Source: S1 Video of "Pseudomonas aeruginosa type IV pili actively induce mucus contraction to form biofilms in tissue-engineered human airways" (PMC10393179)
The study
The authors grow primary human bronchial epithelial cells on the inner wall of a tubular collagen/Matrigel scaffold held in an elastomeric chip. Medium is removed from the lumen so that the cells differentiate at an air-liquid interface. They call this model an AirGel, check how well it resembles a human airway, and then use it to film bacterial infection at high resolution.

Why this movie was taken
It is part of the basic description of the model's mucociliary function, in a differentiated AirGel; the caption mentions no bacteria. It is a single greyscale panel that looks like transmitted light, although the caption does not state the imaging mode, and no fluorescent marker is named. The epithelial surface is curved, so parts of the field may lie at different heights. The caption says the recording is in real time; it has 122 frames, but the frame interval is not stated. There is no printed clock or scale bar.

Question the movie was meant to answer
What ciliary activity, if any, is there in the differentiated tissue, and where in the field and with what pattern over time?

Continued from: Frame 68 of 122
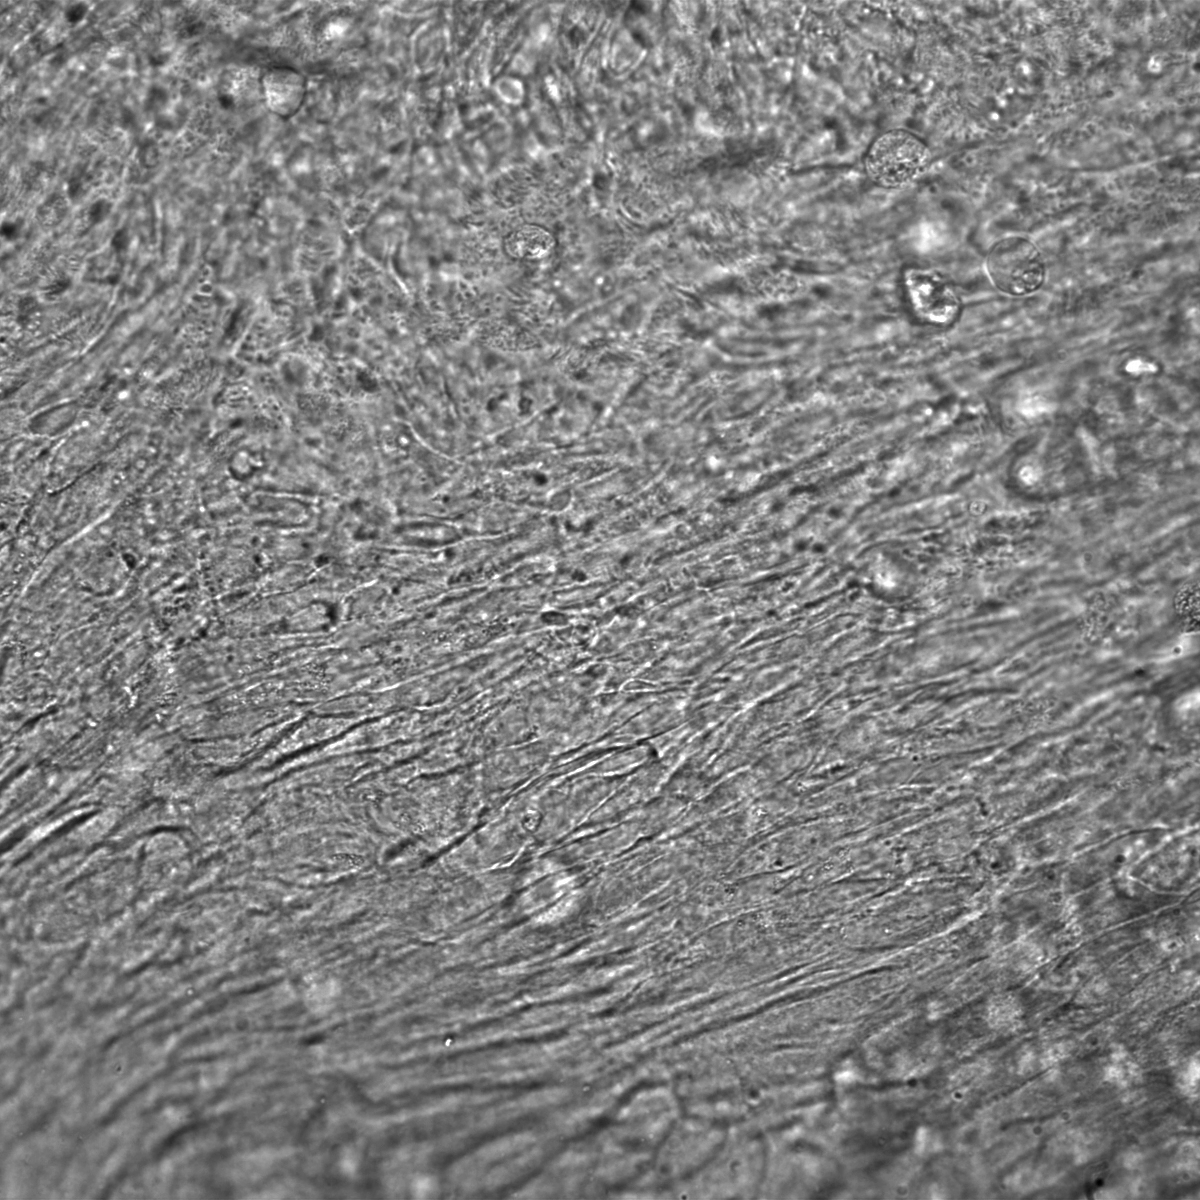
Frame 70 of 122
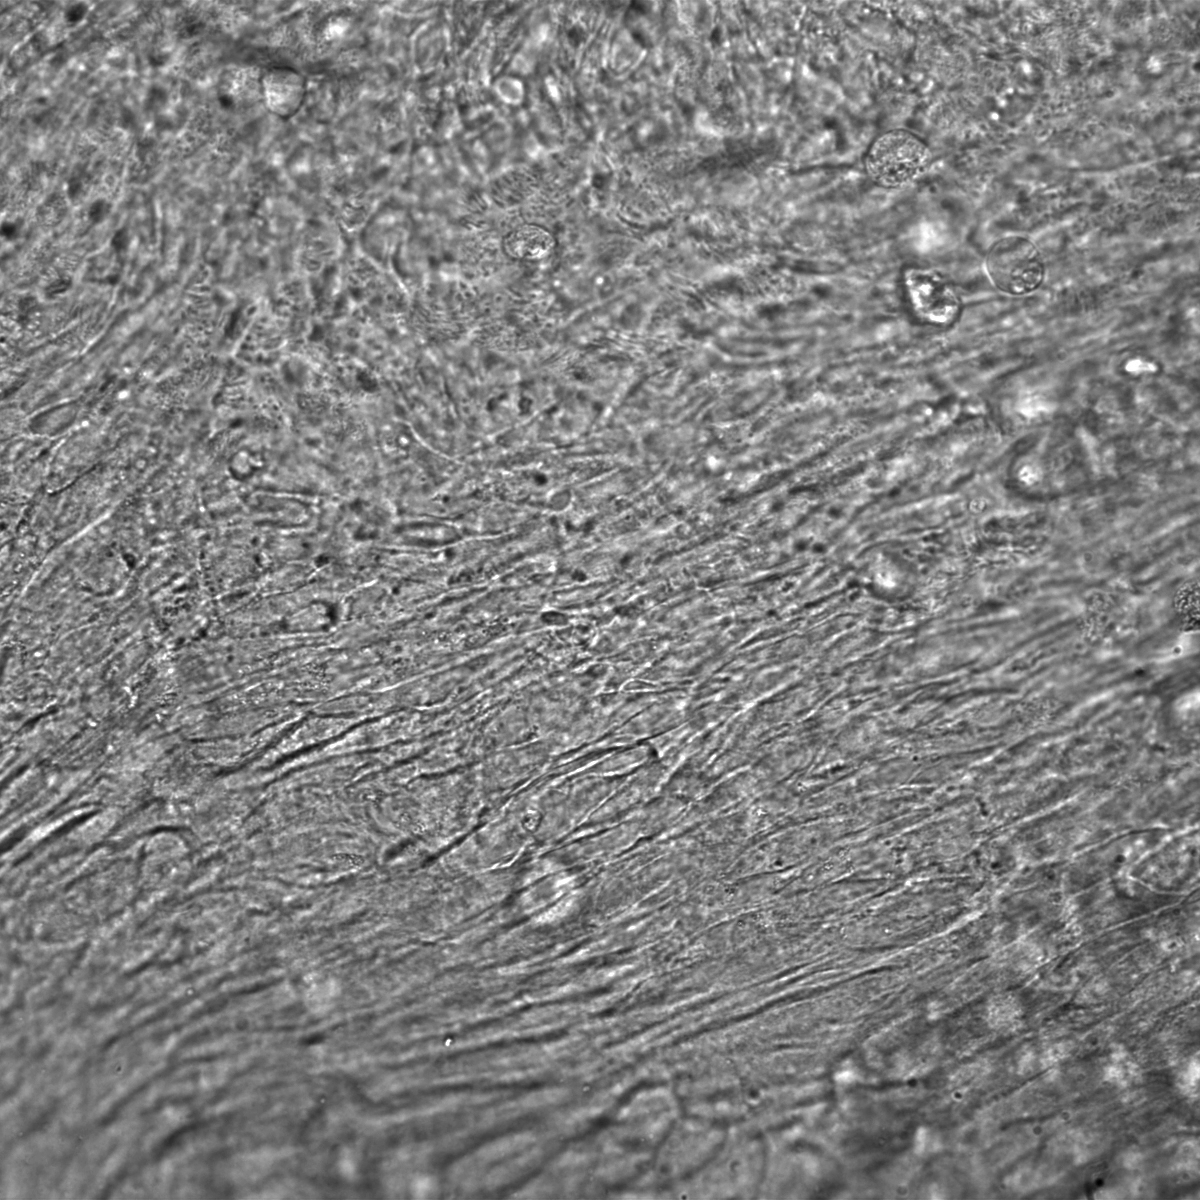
The cilia are again caught nearly half a beat apart, and every active region redraws together. The striations right of the midline and the right-hand patch near the bright rounded body show some of their largest changes, with the rounded body and ridges beside them in place. The bars are visible at both times and have shifted posture, so this is a stroke, not a gain of structure. The texture above the granular body in the upper middle also moves well beyond flicker.

The ciliated strips among the lower left ridges move as well, by two to three times the change in the static surface between them. The small granule on the right makes another part of its swing and the larger bodies keep their places. Beating is sustained in upper and ridged tissue alike, and it still moves nothing along the surface.

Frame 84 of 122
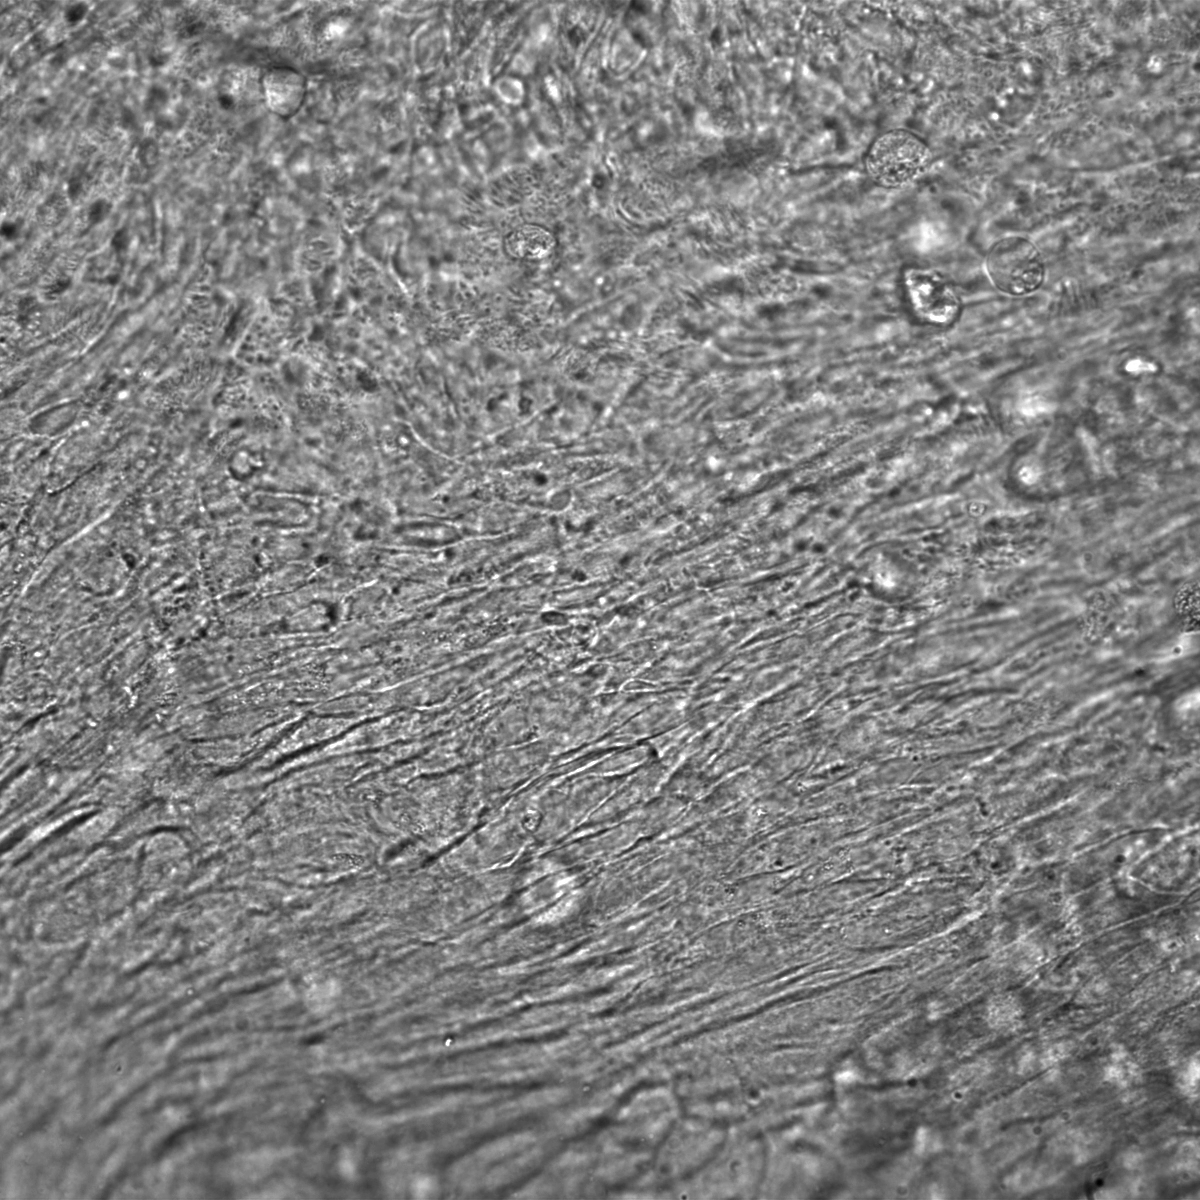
Multiciliated cells beat on through this interval, most of them completing between two and three strokes, but the granule beside the right-hand cilia responds less. From about frame 76 its swing along its usual line shrinks to about half of its earlier size, while the striations of the ciliated patch beside it keep moving as strongly as before. The cilia have therefore not weakened. The granule has probably tilted, changed depth or altered its contact with the cilia or mucus that hold it; the movie cannot tell which.

At frame 84 the row just beyond the clear round body is caught with its bars long and distinct, one posture of a beat that it repeats about every four frames. The strips among the lower left ridges keep their own periods of about five, six and four frames, while the curved lines near the dark fold stay fixed. No cell is recruited or silenced, and the rounded bodies still rock without travelling.

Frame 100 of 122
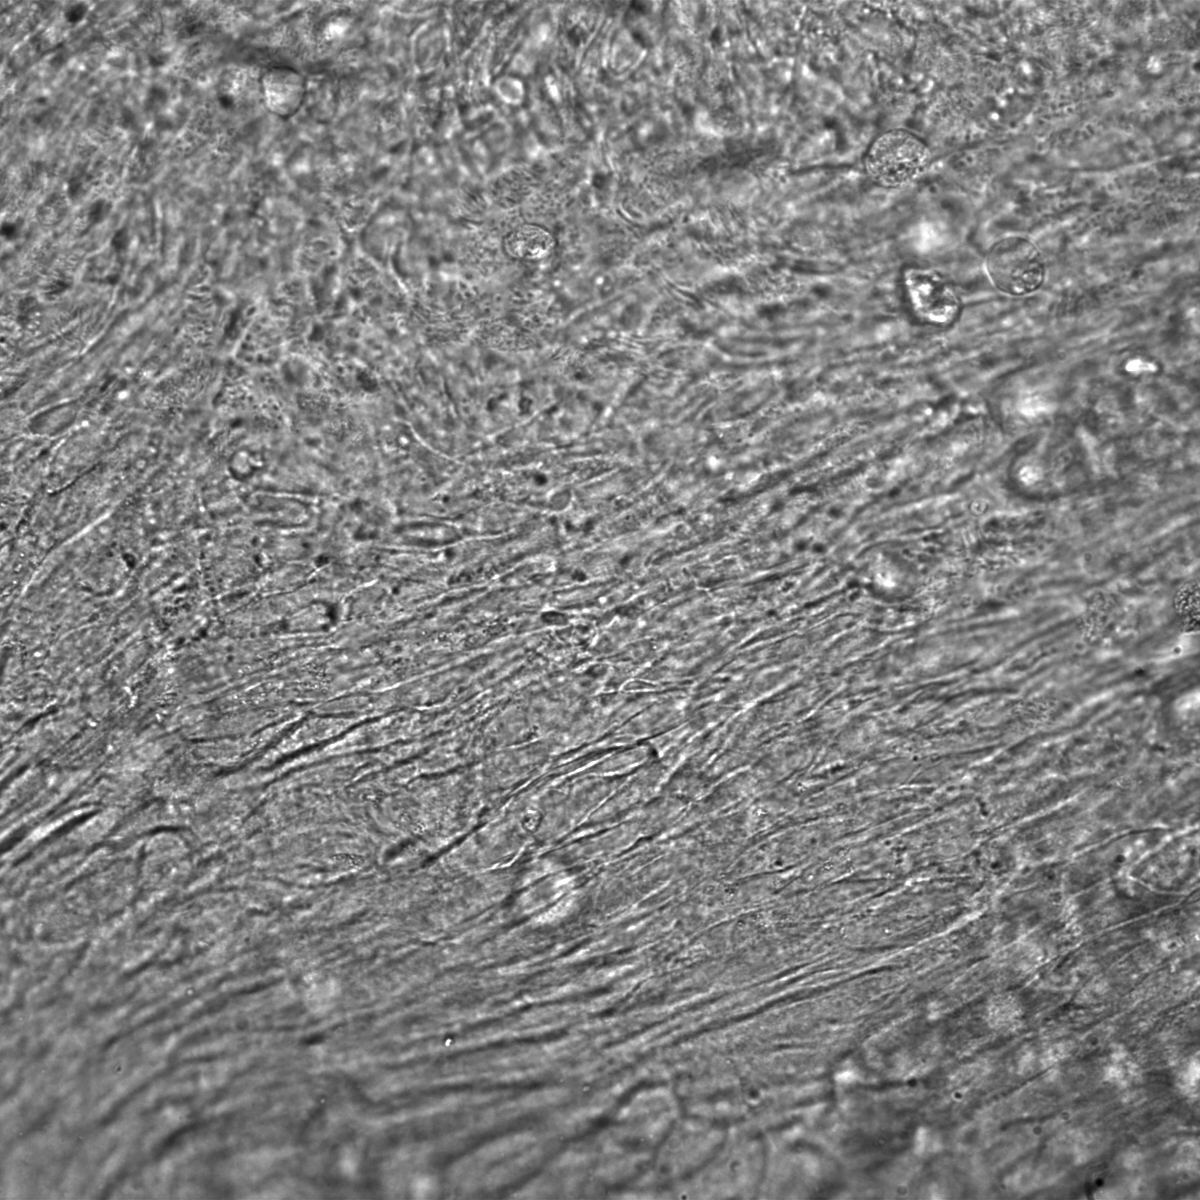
Multiciliated cells keep beating, about three strokes each, and the small granule on the right regains its swing. Its rocking is still reduced until about frame 93, then returns to its earlier size by frame 100, in the same place and at the same five-frame rhythm. Over the same frames the cilia next to it do not change their activity. The temporary loss was therefore probably in the granule's contact or orientation, and its return shows that it stayed tethered beside the cilia.

The row beyond the clear round body and the striations right of the midline are present at both ends of the interval and differ only in posture; neither has faded. The strips among the lower left ridges continue at about five, six and four frames per beat, so no pause is seen there. Rounded bodies rock in place and nothing is carried along the surface, leaving free mucus transport untested.

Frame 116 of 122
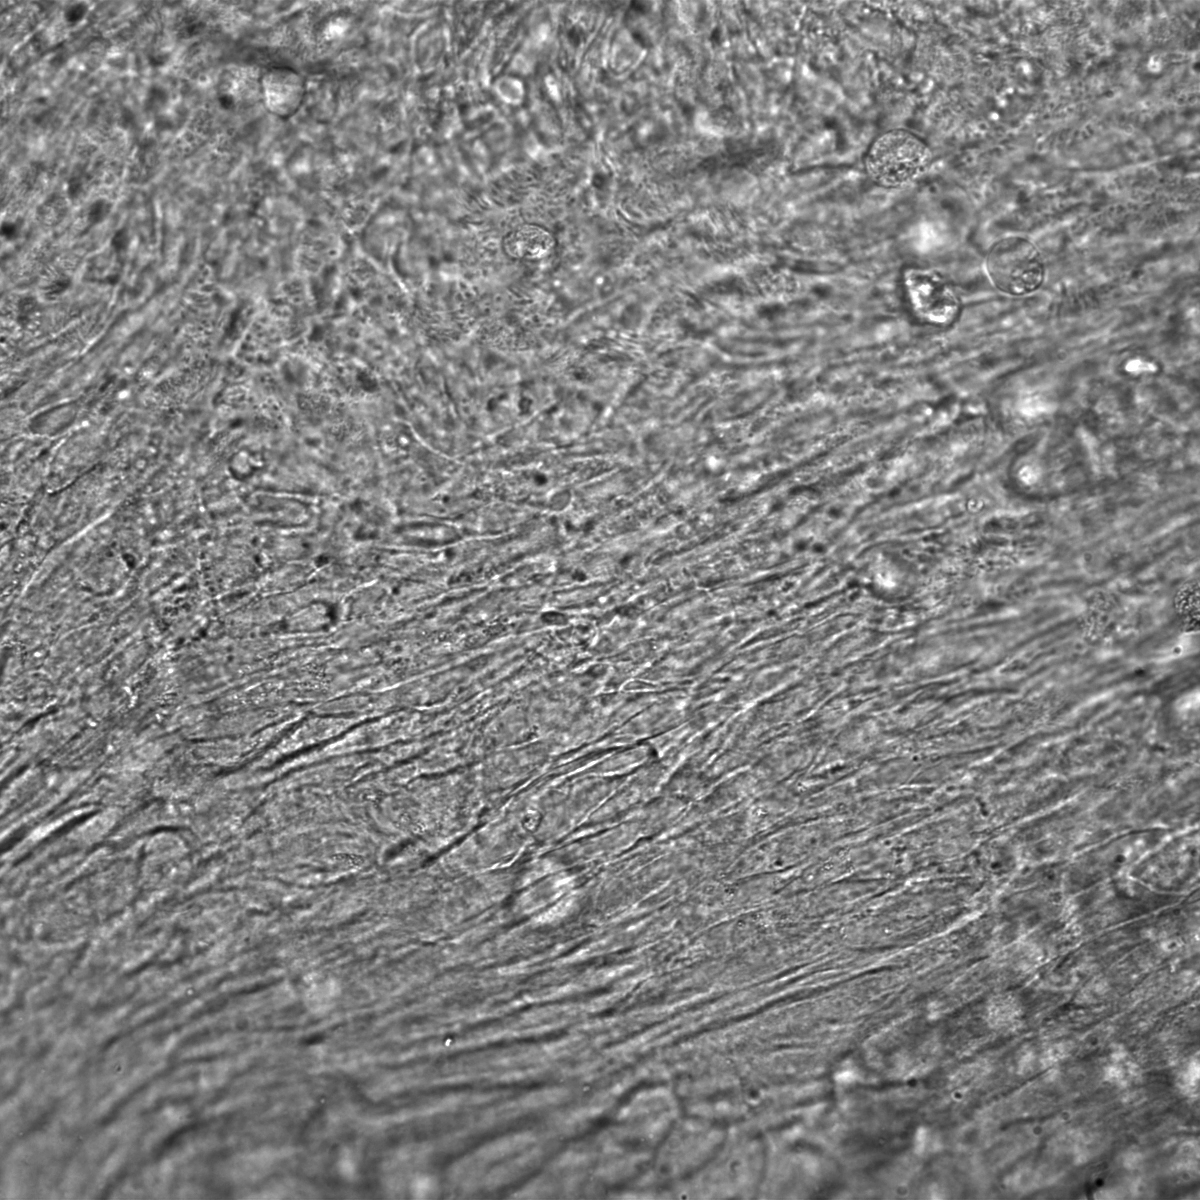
Late in the recording the cilia still beat at the same overall pace and strength, with about three more strokes per typical cell. The granule beside the right-hand cilia now swings through its widest range, up to about a quarter more than early on, but it comes back each time. The striations just beyond the clear round body show long bars at frame 116, and those right of the midline are in another posture. Both have been visible throughout, so this is phase, not recovery. The two patches beat at different rates, and their appearing alike at one moment does not show coupling.

The strips among the lower left ridges keep their separate rhythms, at lower contrast than the upper cells, and the curved lines near the dark fold remain static. No patch is recruited or silenced. The rounded bodies rock without advancing, so ciliary force is plain but transport of free mucus remains untested.

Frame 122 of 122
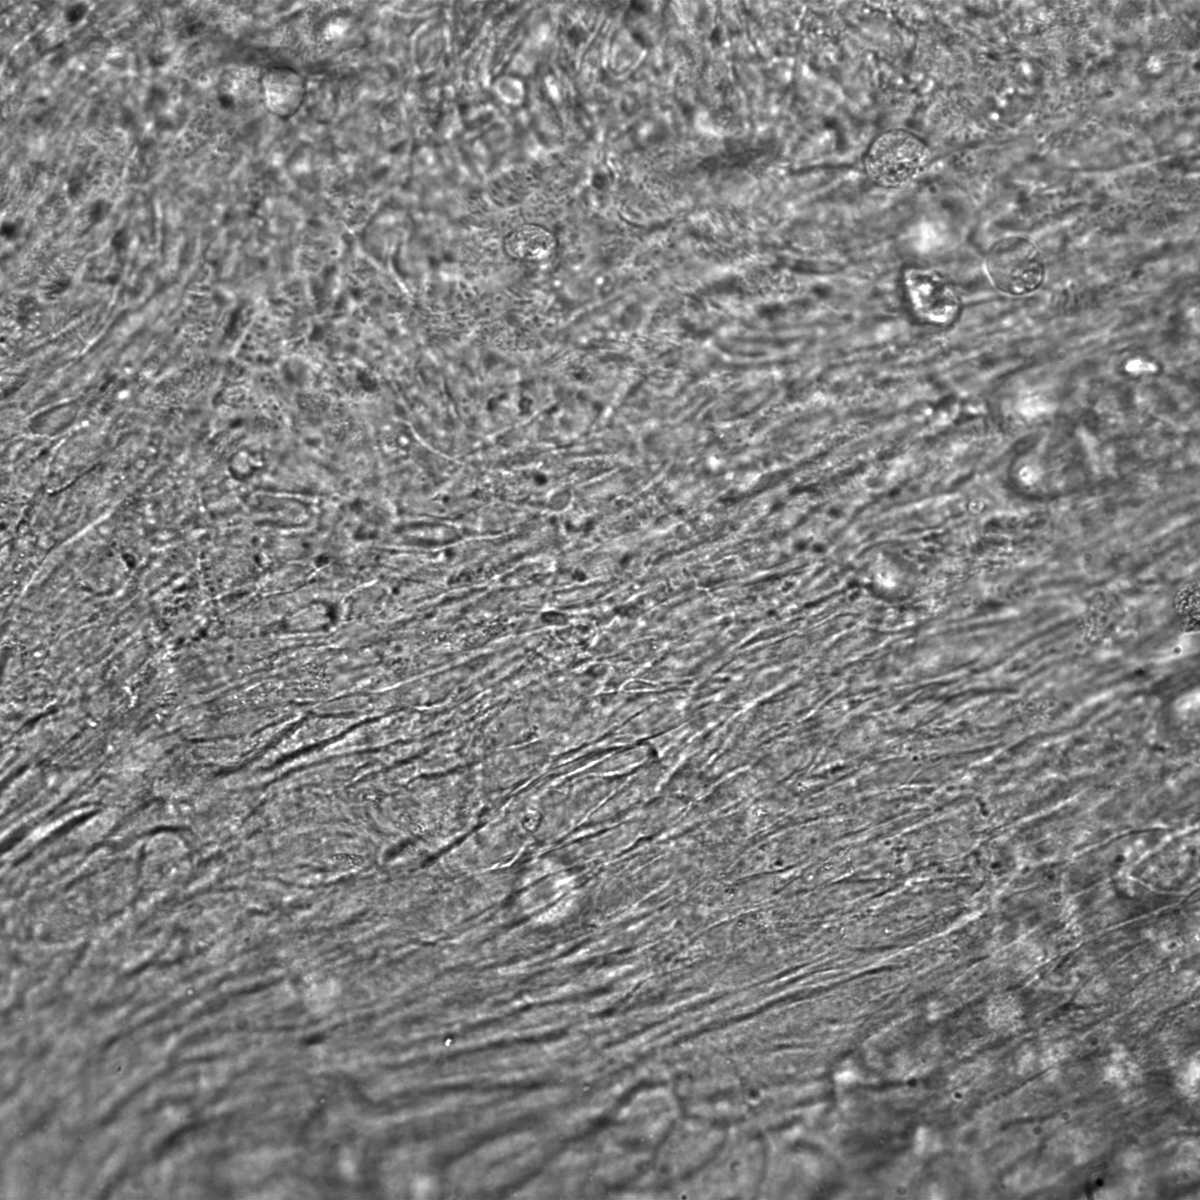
Multiciliated cells are still beating as the recording ends. Six frames are just over one beat for most of them, so several patches, including the lower left strip with a six-frame period, finish close to where they began. The neighbouring strip with a period near four frames ends elsewhere in its stroke. The granule on the right and the rounded bodies rock once more and stay put.

Over the whole recording a typical cell makes about 23 beats, one every five to six frames, with neither pause nor overall decline. Cilia occupy roughly two fifths of the field: broad patches in the upper tissue and narrow strips drawn out along the ridges below, with still surface between. Some cells, such as the row beside the clear round body, beat every three to four frames and others every six, so there is no common phase, and motion at sites one or two cells apart is hardly related. No wave crossing the sheet was found. Weak signal in the blurred lowest tissue may hide more cilia. Rate in hertz, power-stroke direction and free mucus transport remain unknown.

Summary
Human bronchial cells line a soft tube, and multiciliated cells among them beat in place throughout the recording. In such cells, axonemal dynein bends hundreds of cilia per apex, which can move the overlying mucus. Time is given in frames because the interval is unknown. Already by frame 16, patches in the upper tissue and narrow strips among the ridges, including the lower left, returned to the same texture about every five frames while borders held still. A typical cell makes about 23 beats in 122 frames. The row beside the clear round body beats every three to four frames and stays visible, its bars only changing posture. Patches change little over one whole beat (frames 55 to 60) and strongly over half a beat (60 to 62), as regular strokes should. Rounded bodies rock slightly at the beat, and a small granule beside the right-hand cilia swings by about a fifth of its width; its swing halves from about frame 76 and recovers by frame 100 while the cilia beside it keep beating. Nothing travels, and no patch is recruited or silenced.

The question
The movie answers clearly that the differentiated tissue carries beating cilia. They occupy roughly two fifths of the field: broad patches above and elongated strips among the ridges, with still surface between. Activity looks weaker in the lowest tissue, part of which is out of focus. It is continuous, with a typical period of five to six frames (most patches between four and seven), the same in both halves. Cells differ in rate, so they hold no common phase, and motion at sites one or two cells apart is hardly related; no wave across the sheet was found. If the file plays at an ordinary 25 to 30 frames per second, a typical rate would be about 5 Hz, but this is a guess. Human airway explants averaged 8 to 9 Hz (PMC11444503), and undersampling of a faster beat cannot be strictly excluded. Power-stroke direction and transport of free mucus are not shown.

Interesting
1. Bodies rock with the beat but do not advance. Cilia clearly push on them; probably attachment or stationary mucus holds them. The granule's temporary loss of swing, with unchanged cilia beside it, suggests that contact can vary. Tracer beads before and after washing, with mucin and viability staining, would separate these.

2. Neighbouring cells beat at different rates: three strips in the lower left repeat about every five, six and four frames. In human bronchi, mucus moved faster where beating was metachronal at the same beat frequency (PMC11444503), so this local disorder might limit clearance here. Confidence is high for the rates and low for the consequence. Calibrated high-speed imaging with beads, before and after thinning the mucus to alter fluid coupling, would test it.

3. Ciliated strips in the ridged tissue are long and narrow, roughly along the ridges, whereas upper patches point in several directions. This suggests that many ridges are elongated cells, perhaps aligned by tension or tube geometry, although an oblique view of the curved wall could also narrow them. Focal stacks with junction, acetylated tubulin and basal-foot staining, with scaffold shape or stiffness varied, would test this.

